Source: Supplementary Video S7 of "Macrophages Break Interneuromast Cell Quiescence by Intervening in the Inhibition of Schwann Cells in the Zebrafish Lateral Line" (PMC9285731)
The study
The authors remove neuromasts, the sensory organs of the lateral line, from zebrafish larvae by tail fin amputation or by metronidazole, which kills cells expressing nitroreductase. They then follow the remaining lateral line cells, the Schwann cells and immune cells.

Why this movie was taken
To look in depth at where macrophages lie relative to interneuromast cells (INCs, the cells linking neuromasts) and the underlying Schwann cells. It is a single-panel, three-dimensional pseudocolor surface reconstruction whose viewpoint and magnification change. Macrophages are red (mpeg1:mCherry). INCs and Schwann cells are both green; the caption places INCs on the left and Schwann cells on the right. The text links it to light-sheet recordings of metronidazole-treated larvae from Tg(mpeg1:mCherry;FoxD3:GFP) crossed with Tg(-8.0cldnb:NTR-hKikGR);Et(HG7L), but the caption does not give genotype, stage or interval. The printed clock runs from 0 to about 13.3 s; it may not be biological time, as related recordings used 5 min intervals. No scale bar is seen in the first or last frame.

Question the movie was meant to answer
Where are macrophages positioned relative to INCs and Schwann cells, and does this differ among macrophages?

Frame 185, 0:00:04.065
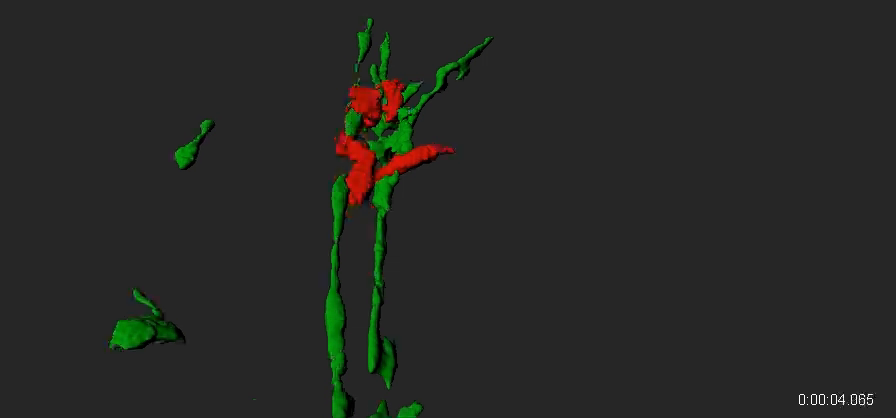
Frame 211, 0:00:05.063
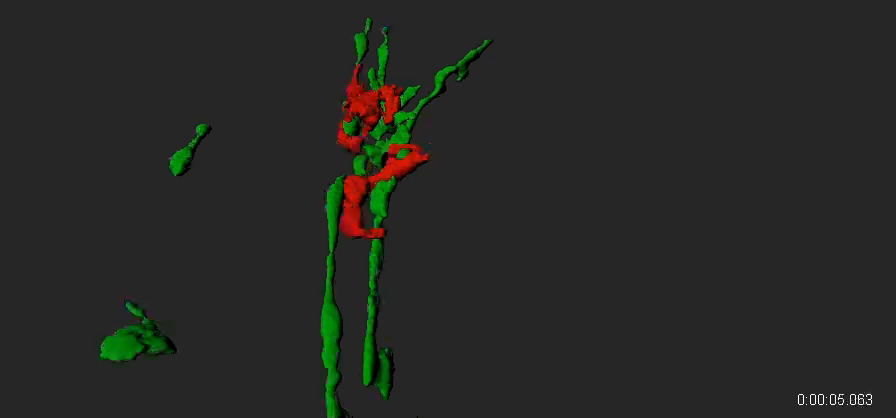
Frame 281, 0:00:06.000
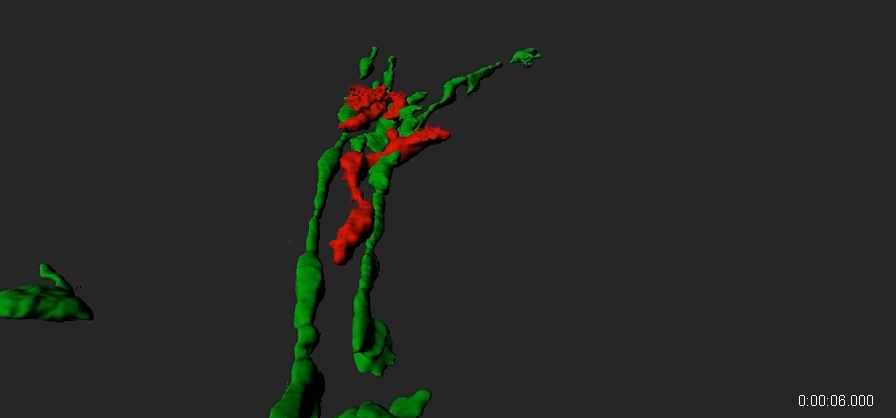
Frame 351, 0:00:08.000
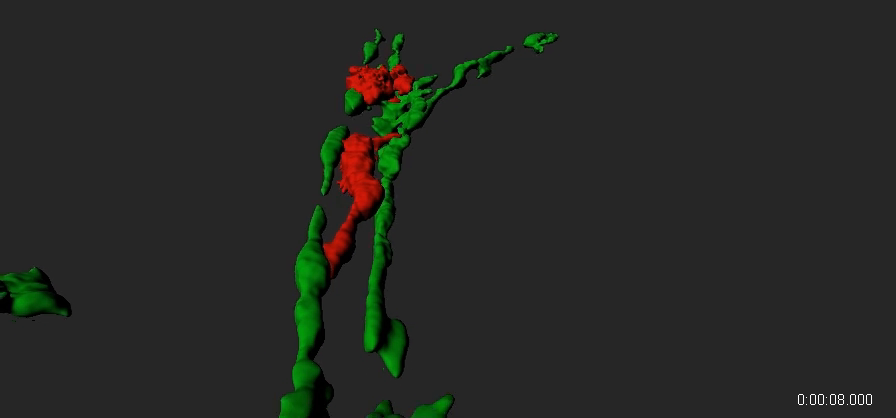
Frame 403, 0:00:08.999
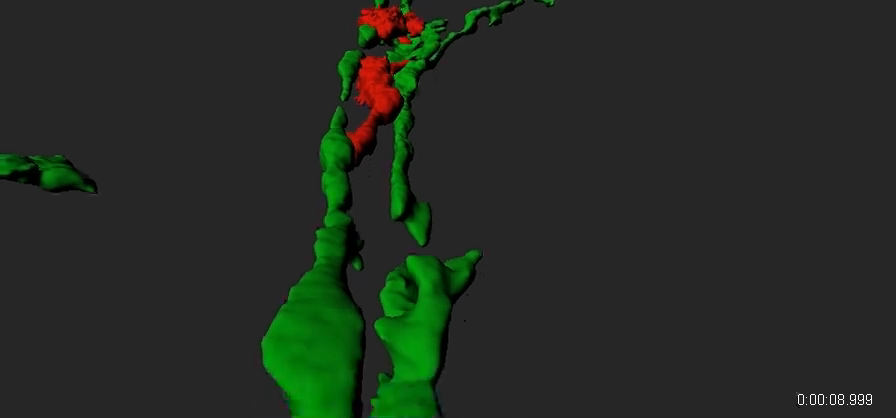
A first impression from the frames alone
Macrophage material repeatedly appears on the outer side of the INC chain at junctions between INCs. At clock 2-3 macrophage material hooks around the upper end of the INC beside the large macrophage. At 9 a small piece sits outside the chain near the top of the next INC. At 10 a curled arm lies where the narrower INC meets the broad one. At 11-12 outer pieces lie at the next junction down, shrinking to a speck at 13. The notes treat these separately; together they suggest macrophages pass around or through the chain at its thin links. Inference: links may be the easiest crossing points or sites of junctional debris or signals. Separate macrophages behind the strand remain possible.

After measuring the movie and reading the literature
Macrophages straddle the cell chain; junction preference unproven
In one fish larva, macrophages reach around to the outer side of a chain of lateral line cells, sometimes at the thin spots between cells, but more than half of the thin spots beside a macrophage were not crossed.

The tests that would settle this - raw stacks, an INC membrane marker, several larvae - cannot be run here, and the counts that can be made do not support a preference for links.

Interneuromast cells form a beaded strand beside the Schwann cells, and macrophages travel along both. The first reader proposed that macrophage material reaches the far side of the strand at the joins between beads. The reaching is real; the specificity is not established.

The movie holds 14 time points of one larva; all other change is camera motion. Macrophage surface lies beyond a visible strand edge at 11 of 14, or 12 of 14 if breaks are bridged by a guide line, in about four episodes. In the first a continuous arm hooks over the top of an interneuromast cell; at t10 an arm bridges a narrow and a broad cell and stays attached through a camera move. The t9 bead sits on a cell body as wide as its median. Material at t11-t12 begins near a join but runs down the body, and the t13 speck is well below the join.

Of 18 link observations with a macrophage alongside, 8 had an outer piece and 10 did not. Body positions had one 28% of the time. Six of the eight come from one break followed through t1-t6; elsewhere it is 2 of 11. A pooled shift test gave p=0.012, but successive time points show the same cells; one per episode gives p=0.075-0.31, while artificial pieces placed on links are detected.

The first 'junction' is itself a hole in the green surface, 16-17 rows at t2-t4, shrinking later. Small gaps that look like the same site remain at t8 and t10 without a macrophage alongside, so I withdraw my earlier statement that it exists only with the macrophage. Whether the macrophage parted the cells, filled a gap, or sat where a dim thread fell below threshold is untested.

The simplest account is the authors' own: macrophages crawl on interneuromast cells, some protrude between these and Schwann cells, and one pushed cells away while 'transpassing'. Figs. 8 and 9 show both positions. That left is the skin side is my inference. Figs. 5-9, S6 and S7 do not examine joins, nor does any paper found in six searches. The other three movies opened cannot separate the two sides.

Straddling is thus ordinary for this paper; link preference is about 10% likely.

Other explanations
1. True preference for INC links as crossing points. For: 8/18 links vs 28% of body windows; t2-t4, t10, t11-t12; pooled p=0.012. Against: 6 of those 8 are one site; 2/11 elsewhere; pieces on bodies at t9 and t13; episode-level p=0.075-0.31. About 10%. Required test not possible here: raw stacks with an INC membrane marker in several larvae.
2. Separate macrophages behind the strand. For: the t9, t11 and t13 pieces have no visible connection; I did not test them by parallax. Against: arms at t2-t3 and t10 are visibly continuous. About 10% as the whole account; may explain some pieces.
3. Surface thresholding or occlusion. For: the first 'junction' is a surface gap of 16-17 rows at t2-t4, and other green gaps flicker (t0-t3, rows 211-234). Against as mere occlusion: background, not red, shows through. About 5% as the whole account, but it weakens every link position.
4. Macrophage opens or fills a gap left by ablation. The gap is largest at t2-t4 with the macrophage there; but small gaps persist without one (t8, t10). One site only; about 3%.

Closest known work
PMC9285731 (source, opened; nearest): same movie and the same on-top / between / transpassing behaviour. Left as new: only position relative to INC-INC links, which is not established here.
PMC7820375 (passages opened): macrophages enter neomycin-injured neuromasts and phagocytose hair-cell debris; about neuromasts, no INC links in the passages read.
PMC4823859 (passages opened): INCs reconnect across ablation gaps under Schwann-cell control; no macrophage positions in the passages read.
PMC12516128 (abstract opening only): Langerhans cells migrate through dense epithelium; general kind only.
Six searches found no report on INC junctions.

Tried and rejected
Splitting biological from camera change. INC width under outer pieces as a thinness test: no thinning at t9, t11 or t13 and about 6% at t12; unusable where green is absent. Pooled shift test p=0.012: not used as evidence because time points are correlated; episode-level p=0.075-0.31. Link-by-link count 8/18, of which 6 are one site; 2/11 elsewhere vs 28% of body windows. My own earlier statement that the upper gap exists only with the macrophage and closes by t6-t7: withdrawn. Replication in Videos 5, 6 and 8: not resolvable.

